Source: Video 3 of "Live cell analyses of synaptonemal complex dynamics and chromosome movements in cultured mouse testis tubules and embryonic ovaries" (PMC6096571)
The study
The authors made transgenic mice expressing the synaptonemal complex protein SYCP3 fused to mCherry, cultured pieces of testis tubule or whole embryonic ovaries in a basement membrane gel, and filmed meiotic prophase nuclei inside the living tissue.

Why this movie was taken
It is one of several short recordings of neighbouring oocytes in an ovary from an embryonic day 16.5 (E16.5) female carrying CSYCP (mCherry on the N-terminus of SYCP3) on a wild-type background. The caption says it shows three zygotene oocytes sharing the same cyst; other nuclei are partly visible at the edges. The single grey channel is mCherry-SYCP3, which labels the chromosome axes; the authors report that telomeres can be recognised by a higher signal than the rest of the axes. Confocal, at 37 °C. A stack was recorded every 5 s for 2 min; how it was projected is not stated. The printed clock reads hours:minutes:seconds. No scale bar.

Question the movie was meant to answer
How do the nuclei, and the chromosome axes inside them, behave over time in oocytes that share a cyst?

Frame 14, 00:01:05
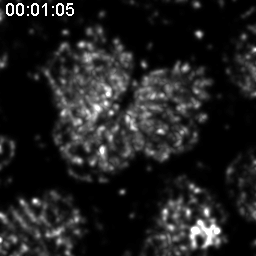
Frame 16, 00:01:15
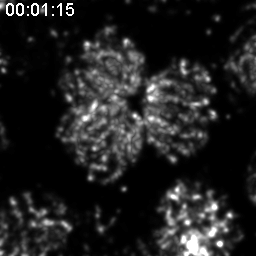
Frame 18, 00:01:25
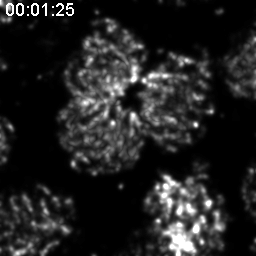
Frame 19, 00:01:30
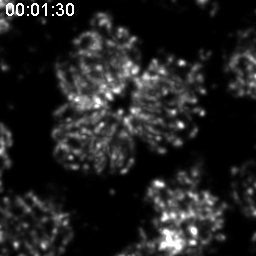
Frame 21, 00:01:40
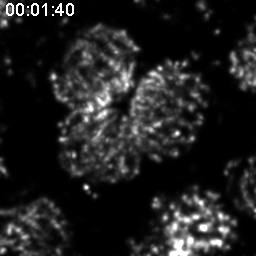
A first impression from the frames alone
Three cyst-mates point their chromosome polarity at one shared point. Seen: at 75-95 s, most clearly 80-85 s, each nucleus has bright spots or short rods on its gap-facing side, with axes running away from the gap. Looser versions occur at 10-20 s and 105 s. Individual spots scatter within 5-10 s, yet the gap-facing sides stay brighter than the far sides. Known: zygotene telomeres can cluster in a bouquet near the centrosome, and in zebrafish the bouquet faces the cytoplasmic bridges. Inference: a cyst-level cue, such as bridges or grouped centrosomes, may set one bouquet direction for all three nuclei, so the steady feature is the direction of pulling rather than any fixed cluster. Overlap where nuclei touch could exaggerate the brightness.

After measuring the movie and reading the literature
Three sister egg nuclei brighten toward each other
In one living mouse ovary, three joined egg-cell nuclei stayed brighter on their inward-facing sides for two minutes while their chromosomes kept moving, but only one of the three clearly had its chromosome lines aimed at the shared centre, and the paper already says that such chromosome-end clusters face each other in pairs.

The cause cannot be tested here: the movie has no bridge, centrosome or telomere marker, an unstated projection and no touching non-sister nuclei. It shows one cyst of three nuclei, and the one test that overlap cannot imitate, axis convergence, is clear in only 1 of 3.

In zygotene, chromosome ends are pulled along the nuclear envelope and can gather into a bouquet. The first reader saw three cyst-mates that seemed to aim this polarity at the small gap between them. Bright spots and rods do border the gap in frames 16-19, but that interval is not an event: spots there are no more numerous than at other times, and two or more in all three nuclei at once occur in 2 of 25 frames.

What lasts is a brighter facing side. It holds in 3 of 3 nuclei in 25 of 25 frames after removing pixels near neighbours. In an inner disc clear of contacts, all three nuclei are brightest within 45 degrees of the cyst centre in 20 of 25 frames. Meanwhile texture is largely rearranged within 5 s (correlation about 0.3). So a steady side and an unsteady pattern coexist, as the reader said.

Axes fan out from the gap in the bottom-left nucleus in 23 of 25 frames. In the right nucleus they run along the gap-to-far line without telling the ends apart. In the top nucleus they do not converge.

Brightness has its own problems. The top/bottom-left contact outshines the gap edge in 25 of 25 frames, though the other two contacts are dimmer. The leptotene pair, described as having dispersed telomeres, also brightens toward its partner (37 of 60 frames), without clear axis convergence; the late-zygotene pair does not (4 of 60). Contact optics must contribute, unless polarity begins in leptotene.

The source paper already states that two bouquets in one syncytium always appeared to face each other, calls this 'kissing', and raises bridges as a cause of synchrony. Fig. 5a and Fig. S6 show such pairs; its one analysed trio, N5, had a sustained bouquet in one nucleus only. In zebrafish the centrosome beside the telomere cluster sits at the cytoplasmic bridge, and mouse cysts form rosettes. A trio with a common centre is the expected extension, though I did not find it stated.

Best reading: loose bouquet-type polarity facing the cyst centre plus contact brightening, in this cyst. Unprojected stacks with TEX14 and pericentrin, compared with touching non-sisters, would decide.

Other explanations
1. Contact/overlap optics only: about 30%. For: leptotene pair shows facing brightness in a single plane without axis convergence; the top/bottom-left contact is brighter than the gap edge in 25 of 25 frames; spot ratio shrinks with exclusion. Against: the other two contacts are dimmer than the gap edge (25 and 24 of 25 frames), and late-zygotene nuclei touch without a consistent facing dipole; overlap cannot make the bottom-left axes converge.
2. Geometry of curved axes on a projected sphere: about 7% as the main cause. For: explains the two-ended right nucleus. Against: predicts no preference for the gap, yet bottom-left scores 0.35 toward it and 0.08 away.
3. Chance alignment of three independent nuclei: about 3% . For: one cyst, serially dependent frames. Against: held in 20 of 25 frames while texture was reshuffled.

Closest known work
NEAREST: PMC6096571 (opened; the source): same tissue, stage and reporter; pairs of bouquets always face each other. Left as new: only a trio with a shared centre and a measured direction that outlasts the texture, in one cyst.
PMC4704784 (opened): zebrafish zygotene nests; centrosome faces the telomere cluster and lies at the cytoplasmic bridge, so the last division plane is proposed to preset the bouquet axis. Same idea as the reader's inference; another species, sister pairs.
PMC12978699 (opened): mouse cysts form a rosette around fusome-like material with centrosomes and bridges; a plausible common centre, but 'bouquet' and 'telomere' gave no match.
PMC12646306 (opened): Xenopus cysts with rosette fusome and telomere bouquets; passages read do not give bouquet direction relative to the rosette.
PMC8249907 (opened): Tex14 mutant mouse cysts, the natural test material; 'bouquet', 'telomere' and 'SYCP3' gave no match.
PMC9708067 (opened): review of mouse cyst polarity; passages read say nothing on bouquet direction.
PMC13596425 (opened, preprint): NEMP1 in bouquet formation and rapid movements; no cyst-level direction in passages read.

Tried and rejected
Frames 16-20 as a special event: rejected. First spot count discarded: unsmoothed saturated plateaus could give duplicate peaks; redone on smoothed images. Pure overlap: insufficient alone. Axis convergence in all three nuclei: rejected, 1 of 3 clear. The convergence test finds the visible bottom-left fan but not Video 4's brief bouquet, so very short or single-plane clustering can escape it. The averaged gap angle printed for the right nucleus in a check is a wrap-around error and was not used. Could not be run: 3D angles, markers, touching non-sisters, Tex14 mutant.

